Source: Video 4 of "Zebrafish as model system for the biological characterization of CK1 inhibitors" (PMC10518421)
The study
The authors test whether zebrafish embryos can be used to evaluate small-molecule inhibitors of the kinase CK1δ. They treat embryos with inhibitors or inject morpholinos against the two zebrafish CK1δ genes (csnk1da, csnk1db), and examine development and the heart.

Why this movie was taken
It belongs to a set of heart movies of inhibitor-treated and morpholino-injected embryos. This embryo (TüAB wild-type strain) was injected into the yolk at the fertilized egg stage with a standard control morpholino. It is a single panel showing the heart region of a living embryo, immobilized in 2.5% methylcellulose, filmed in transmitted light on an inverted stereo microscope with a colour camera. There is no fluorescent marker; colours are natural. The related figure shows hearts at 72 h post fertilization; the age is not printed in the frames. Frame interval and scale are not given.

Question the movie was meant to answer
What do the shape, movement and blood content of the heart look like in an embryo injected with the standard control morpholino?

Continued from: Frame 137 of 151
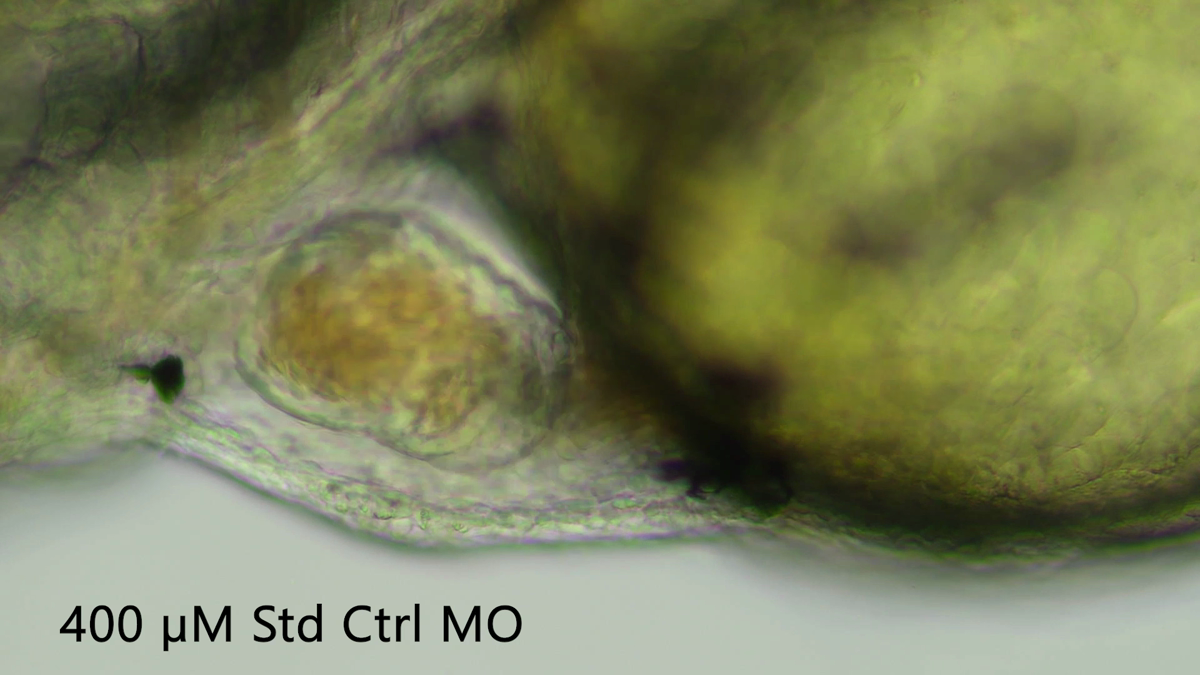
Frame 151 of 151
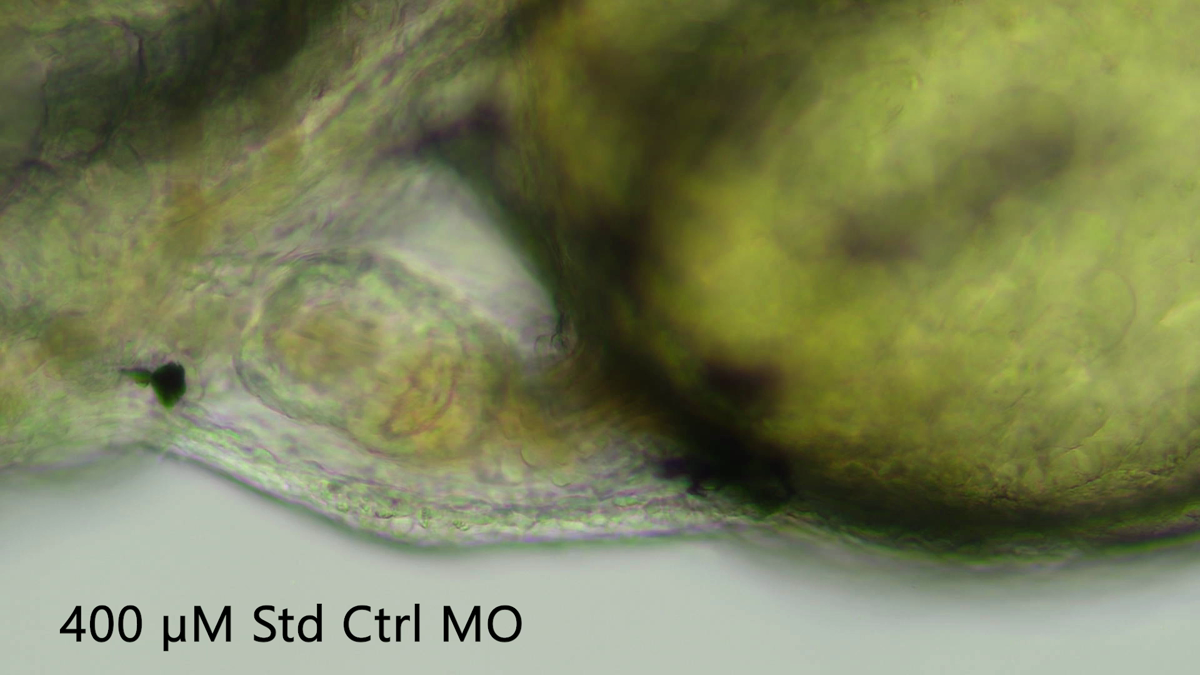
The control heart ends the movie still pumping at its established pace. The ventricle is full again at frame 146, ten frames after frame 136, and about thirteen beats since frame 11 average 10.4 frames each. It is last seen in late systole, with the atrium refilling beside the yolk.

This beat bears on backflow. At full filling a neck of erythrocytes joins the ventricular pool to the inlet pocket between pale flanks, probably endocardial cushions (frame 146). The neck narrows at frame 147. By frames 150–151 the remaining ventricular blood has withdrawn headward, and a pale zone separates it from the slit. Ejection toward the outflow is therefore more likely than a large reverse jet, although a small leak could go unseen.

The control heart is thus looped, blood-filled and regularly contracting in two alternating chambers, without visible oedema: a sound baseline for the knockdown embryos. Absolute heart rate cannot be derived without the frame interval.

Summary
The control embryo's heart works as a two-chamber pump. A thin-walled atrium beside the yolk passes venous blood through the atrioventricular canal into a thicker-walled, head-side ventricle. The ventricle is full and its erythrocytes nearly still at frames 1, 11, 22, 32, 53, 63, 84, 105, 136 and 146. It empties over about five frames while blood gathers in the atrium (frames 3–8, 151). The atrium then transfers its blood into the relaxing ventricle within two to three frames (frames 8–11, 103–105).

Beats average 10.4 frames from frame 11 to frame 146, with no slowing between the first and second half of the movie. The kymograph repeats this pattern to the end without an obvious pause or dropped beat, as expected of a stable pacemaker and intact conduction. The ventral body wall barely moves, and the pericardium shows no progressive swelling. The order of filling and emptying identifies the large head-side pool as ventricle. Ejection through the outflow tract was inferred, because that exit was not resolved.

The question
The movie answers the question clearly for this embryo. Its heart is compact and looped, with overlapping chambers and a close-fitting pericardium without obvious oedema (frames 1, 32). Atrium and ventricle contract alternately and regularly (frames 3–11, and the kymograph). Blood content is high: erythrocytes pack the full ventricle (frames 1, 32), leave only a small residue near end-systole (frame 8), and collect in the atrium meanwhile (frames 8, 151).

The movie answers only partly whether injection is harmless. It shows one embryo, with no uninjected sibling beside it. Heart rate, stroke volume and valve competence cannot be measured without time, scale and clearer outflow and leaflets.

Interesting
Blood begins to return beside the yolk while the ventricle is still almost full, a little under one frame before the pericardial space above the heart widens (frames 53–55, and in the average of all beats). Suction by ventricular contraction therefore probably does not start atrial filling; atrial relaxation under venous pressure is the simpler guess. Suction could still add to the later filling, when the pool within the heart grows as the ventricle empties. Opening the pericardium, or measuring its pressure, while tracking erythrocytes in the inflow would test it.

The atrioventricular inlet changes from a cell-packed pocket to a slit with two curved edges, which widens again before the ventricle has finished emptying (frames 129–137, 146–151). The edges are probably endocardial cushions that come together early in systole and limit backflow, but the late widening leaves closure uncertain, and overlapping atrium could look similar. Published accounts differ: the cushions are said to prevent retrograde flow effectively from about 50 h (PMC13025464), or not fully at 72 h (PMC6831700). Fast light-sheet imaging of labelled endocardium and erythrocytes would resolve closure and leakage.

The ventricle receives most of its blood during the brief atrial emptying (frames 103–105), with little clear earlier inflow. This agrees with work on zebrafish larvae, where atrial contraction is the main determinant of ventricular filling (PMC8771564). Ventricular output may therefore depend strongly on atrial contraction. I am moderately sure. Optogenetically silencing the atrium, or examining mutants with weak atrial contraction, while measuring ventricular volume would test this.

